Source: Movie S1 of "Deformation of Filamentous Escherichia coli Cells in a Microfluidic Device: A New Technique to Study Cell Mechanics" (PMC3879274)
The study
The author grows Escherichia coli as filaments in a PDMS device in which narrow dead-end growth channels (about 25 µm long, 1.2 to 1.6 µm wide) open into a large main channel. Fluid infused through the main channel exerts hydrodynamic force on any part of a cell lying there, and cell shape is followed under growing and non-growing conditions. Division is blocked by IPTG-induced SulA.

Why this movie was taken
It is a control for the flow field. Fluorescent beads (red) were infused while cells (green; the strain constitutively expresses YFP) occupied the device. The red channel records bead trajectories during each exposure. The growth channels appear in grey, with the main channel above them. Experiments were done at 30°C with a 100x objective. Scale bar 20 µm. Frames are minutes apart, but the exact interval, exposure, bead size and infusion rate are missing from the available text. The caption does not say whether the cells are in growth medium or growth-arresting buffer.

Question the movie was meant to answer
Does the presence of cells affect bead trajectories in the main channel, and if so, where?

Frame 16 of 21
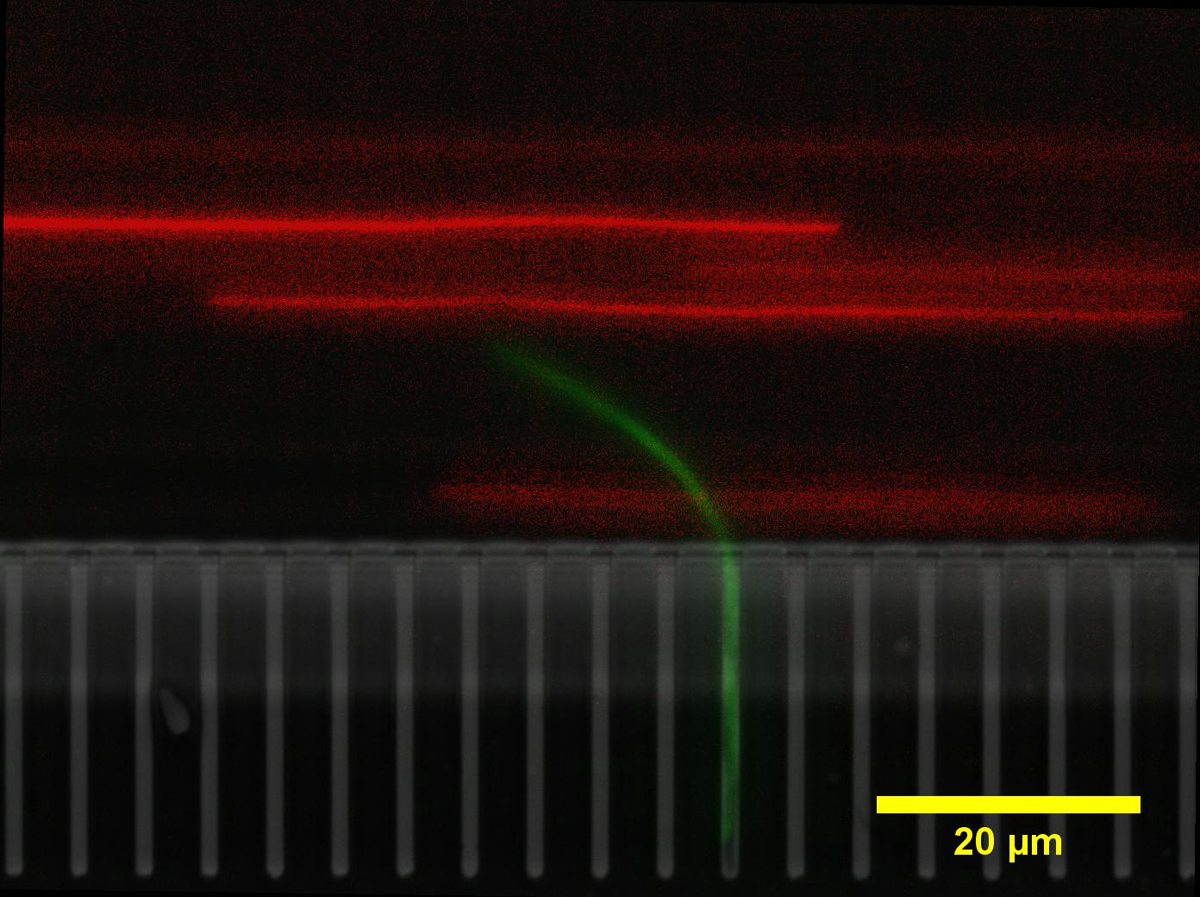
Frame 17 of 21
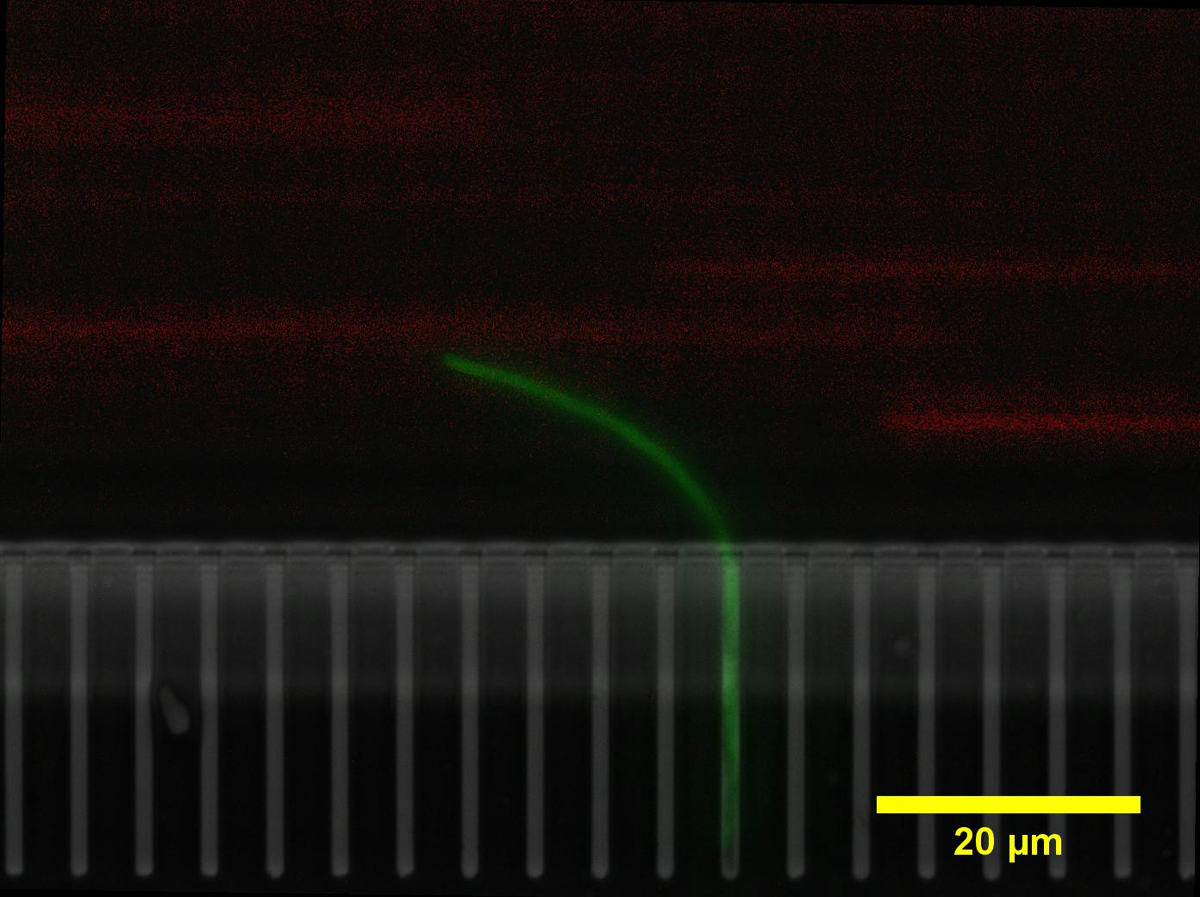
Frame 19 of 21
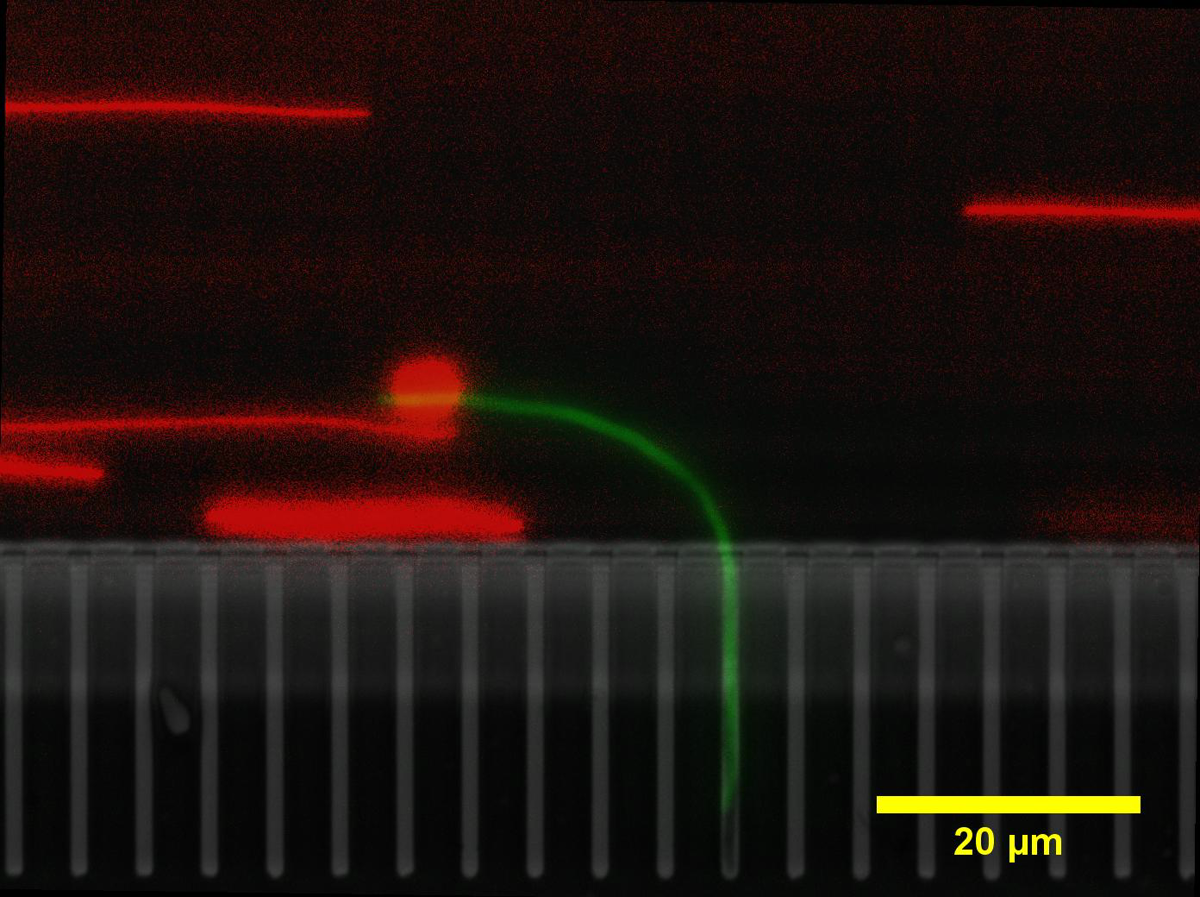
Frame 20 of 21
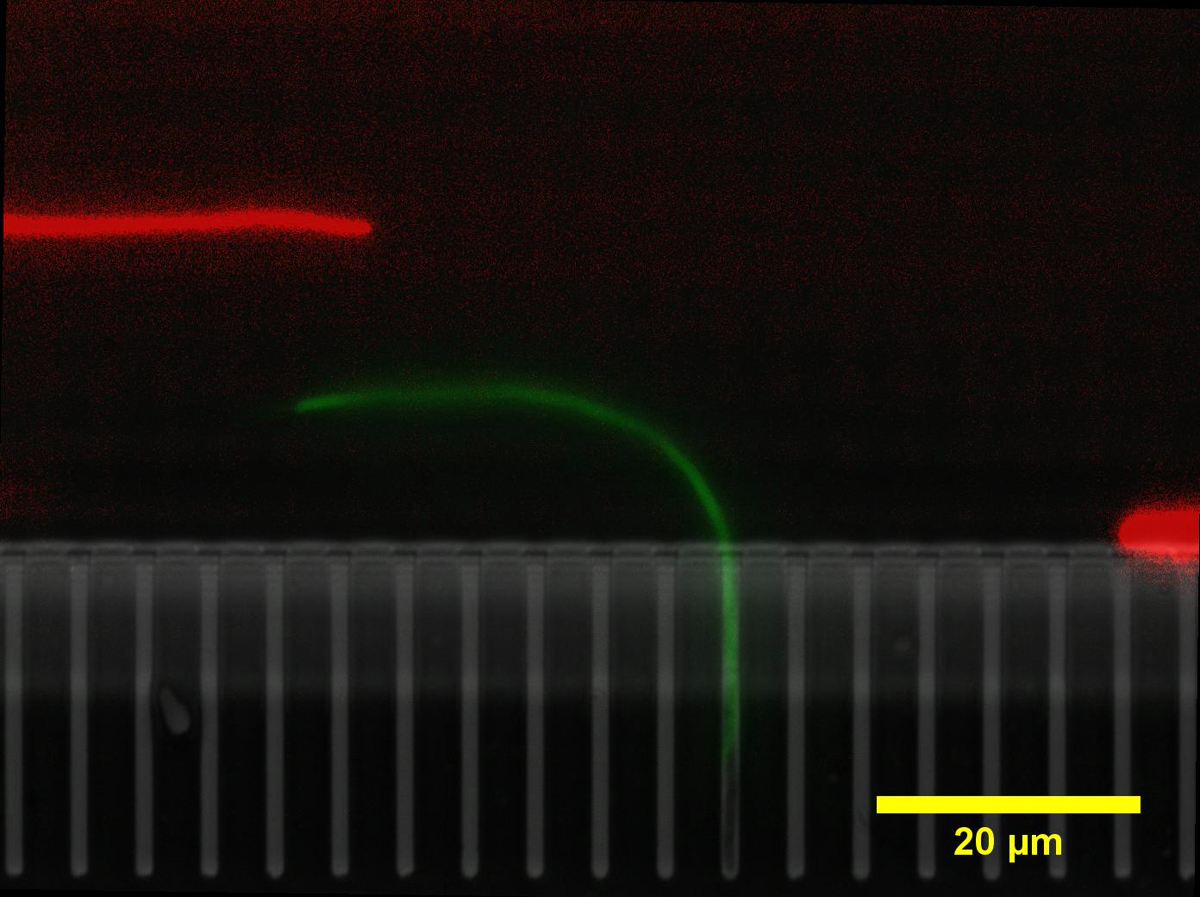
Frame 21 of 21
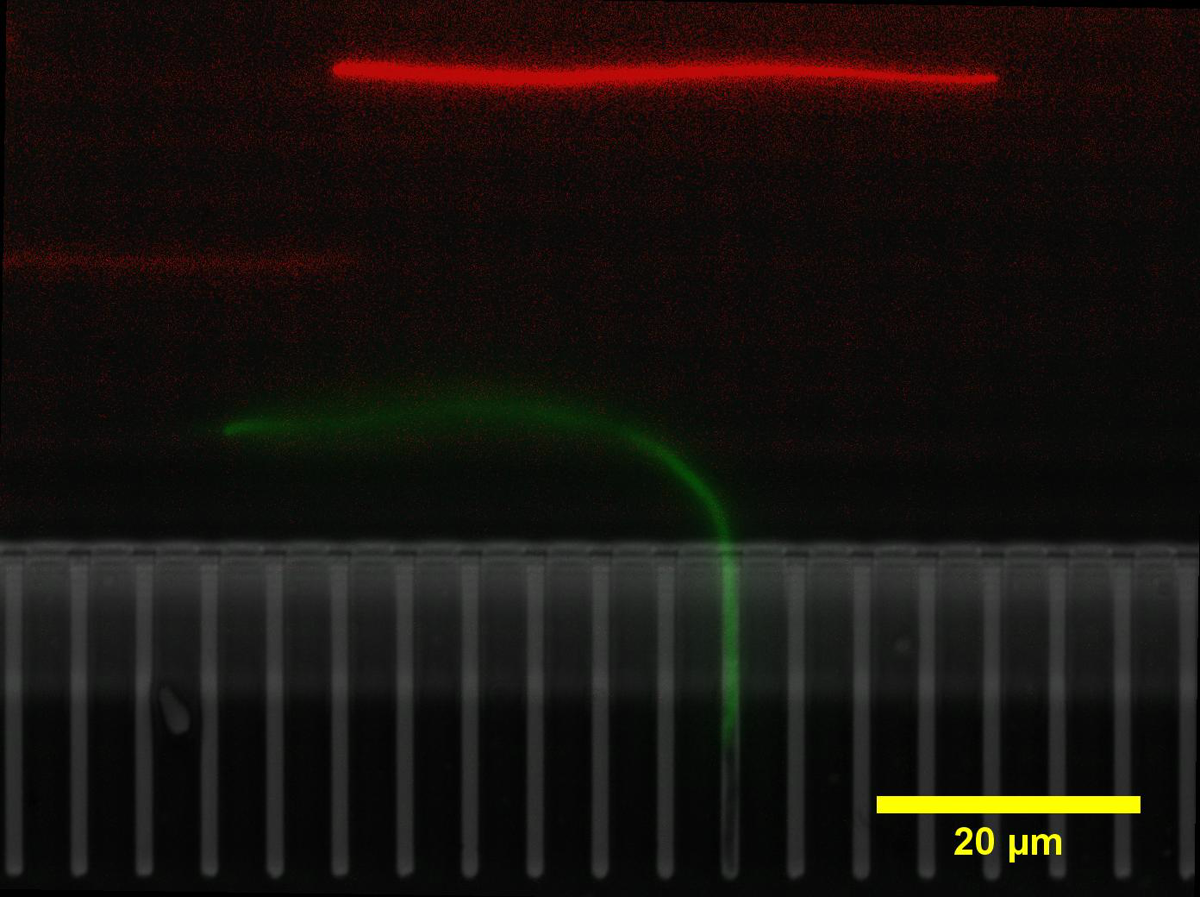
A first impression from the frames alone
Bend carried outward past parallel, consistent with curvature set into newly made wall. Seen: the outer part turns from steeply oblique (frame 16) to nearly parallel to the flow (18, 19), then slightly wallward of parallel (20, 21). Established: drag from a steady flow parallel to the wall tends to align a straight elastic rod with the flow, and growing E. coli walls can bend irreversibly under load. Inference: growth and pull-out move material from the high-moment region near the mouth downstream. If that material keeps part of its curvature, the outer arm continues the same turn and overshoots toward the wall. The shape would then record past loading. The notes report a similar dip in Movie S2. Tilt in depth or locally wallward flow remain alternatives.

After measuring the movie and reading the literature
Growing bacterial filament tips past the flow direction
In both of the two growing E. coli filaments filmed with beads, the arm lying in a steady flow ends up tipped about 10 to 14 degrees past the flow direction, and its bend pattern mostly moves outward with the cell, as it would if the growing wall had kept part of an earlier bend, though the unloaded shape was never tested.

The test that would decide the cause is missing: flow is never stopped on an overshooting filament and there is no z-stack, so the unloaded shape is unknown. What follows is from two cells.

Both filaments go past the flow direction. In the main movie the outer few micrometres turn from 152 deg in frame 16 to about 182-184 in frames 18-19 and 188 in frame 20, where 180 is parallel. S2 reaches 194 deg, in its last frame only. The turn is not steadily progressive: frame 18 lies lower than 19, and the far end of frame 21 turns back to parallel.

Both cells grow, by 4.6% and 6.4% per frame, and slide outward. Curvature detail matches the next frame better when moved with the cell than when fixed in space in 11 of 13 frame pairs with one tracer and 12 of 13 with another; smooth synthetic filaments give 7 of 12. Two pairs with the first tracer clearly oppose this, and a free search with the second tracer lands within 1 um of the predicted shift in only 5 of 13 pairs, 1 of 7 in the main movie. So moving curvature is well supported in S2 and suggestive in the main movie.

As to cause, a straight planar elastic rod in parallel shear stays below 180 deg at every load modelled. A rod whose rest curvature follows its shape can overshoot, but only at enough load and rate: all seven runs in a check did and none of the four plastic runs in a check. The best fit needs about 8 times the growth rate, whereas a review puts straightening at almost twice the elongation rate. The model also lacks the reversed outer curve seen in both cells. Blurred mid-arms with sharp tips suggest a three-dimensional shape. Streaks show little wallward flow, at most 3.5 deg, but none clean beside the overshooting arm.

The source paper already shows that growing cells keep curvature after flow stops and non-growing ones do not; its 31 tabulated non-growing cells never pass parallel, though all are shorter. Its growing cell in Fig. 2B ends about parallel without a clear dip. Fig. S5 and Amir et al. could not be opened. I judge this a new case of a known mechanism, about 60% likely, with out-of-plane shape the main rival.

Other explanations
1. Out-of-plane rest shape, about 25% as main cause, and possibly combined with the above. For: mid-arm blurred (FWHM up to 2.1 um) with sharp tip (about 1.0-1.2 um) in main 20-21 and S2 3-7; Text S1 says cells rise several um; reverse curvature is not made by the planar model. Against: projection along the optical axis cannot alone lower the tip in-plane; defocus or a 3D shape could still contribute. No z-stack to test it.
2. Locally wallward flow, about 7%. Main: 6 clean streaks within 0.9 deg of the wall (median 0.24). S2: 2 of 6 streaks head wallward, by 1.6 and 3.5 deg, both in frame 3. Less than the 10-14 deg overshoot, but no clean streak lies beside the overshooting arm. A looser search gave larger slopes from fragments and merged tracks, not used.
3. Transient elastic swing or changing load, about 8%. The frame 18-19 change shows something varied; steady elastic shapes do not overshoot, transients were not modelled.
4. Bead at the tip in frame 19: not seen at the tip in frames 20-21, when overshoot is largest. Rejected for this cell.
5. Tracing or tilt artefact: rejected for the overshoot (two tracers, tilt 0.13 deg); not rejected for fine curvature detail in the main movie.

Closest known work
Nearest opened: PMC3879274 (source). Same device and cells; reports kept curvature in growing cells by stopping flow. Left as new: overshoot past the flow direction and curvature followed along the moving cell, in two cells, without a flow stop.
PMC5832919 (review, passages opened): bent cells grow into curved shapes and later straighten at almost twice their elongation rate. Same mechanism; no overshoot in passages read.
PMC13484413 (preprint, passages opened): theory of growing visco-elasto-plastic rods and shape memory; not this cell or flow.
Not opened because outside the open collection: PMC4000856 (Amir et al. 2014), which the source says used essentially the same setup and could already show this; PMC5540194.

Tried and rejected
Rejected: image tilt, tracing error as cause of the overshoot, bead at the tip, planar steady elastic bending (max 179 deg). Came out against or unclear: tracer 2 best-shift search (5 of 13 near prediction, including 0.00 vs 4.47 um for main 15-16 and edge-limited -6.0 and -3.5 um); tracer 1 pairs main 14-15 and S2 2-3; low-load plastic runs without overshoot. Second tracer does not reproduce fine curvature in main frames 17-19. Not possible here: flow stop, z-stack, long growth-arrested control, Fig. S5 plot, Amir et al. text.

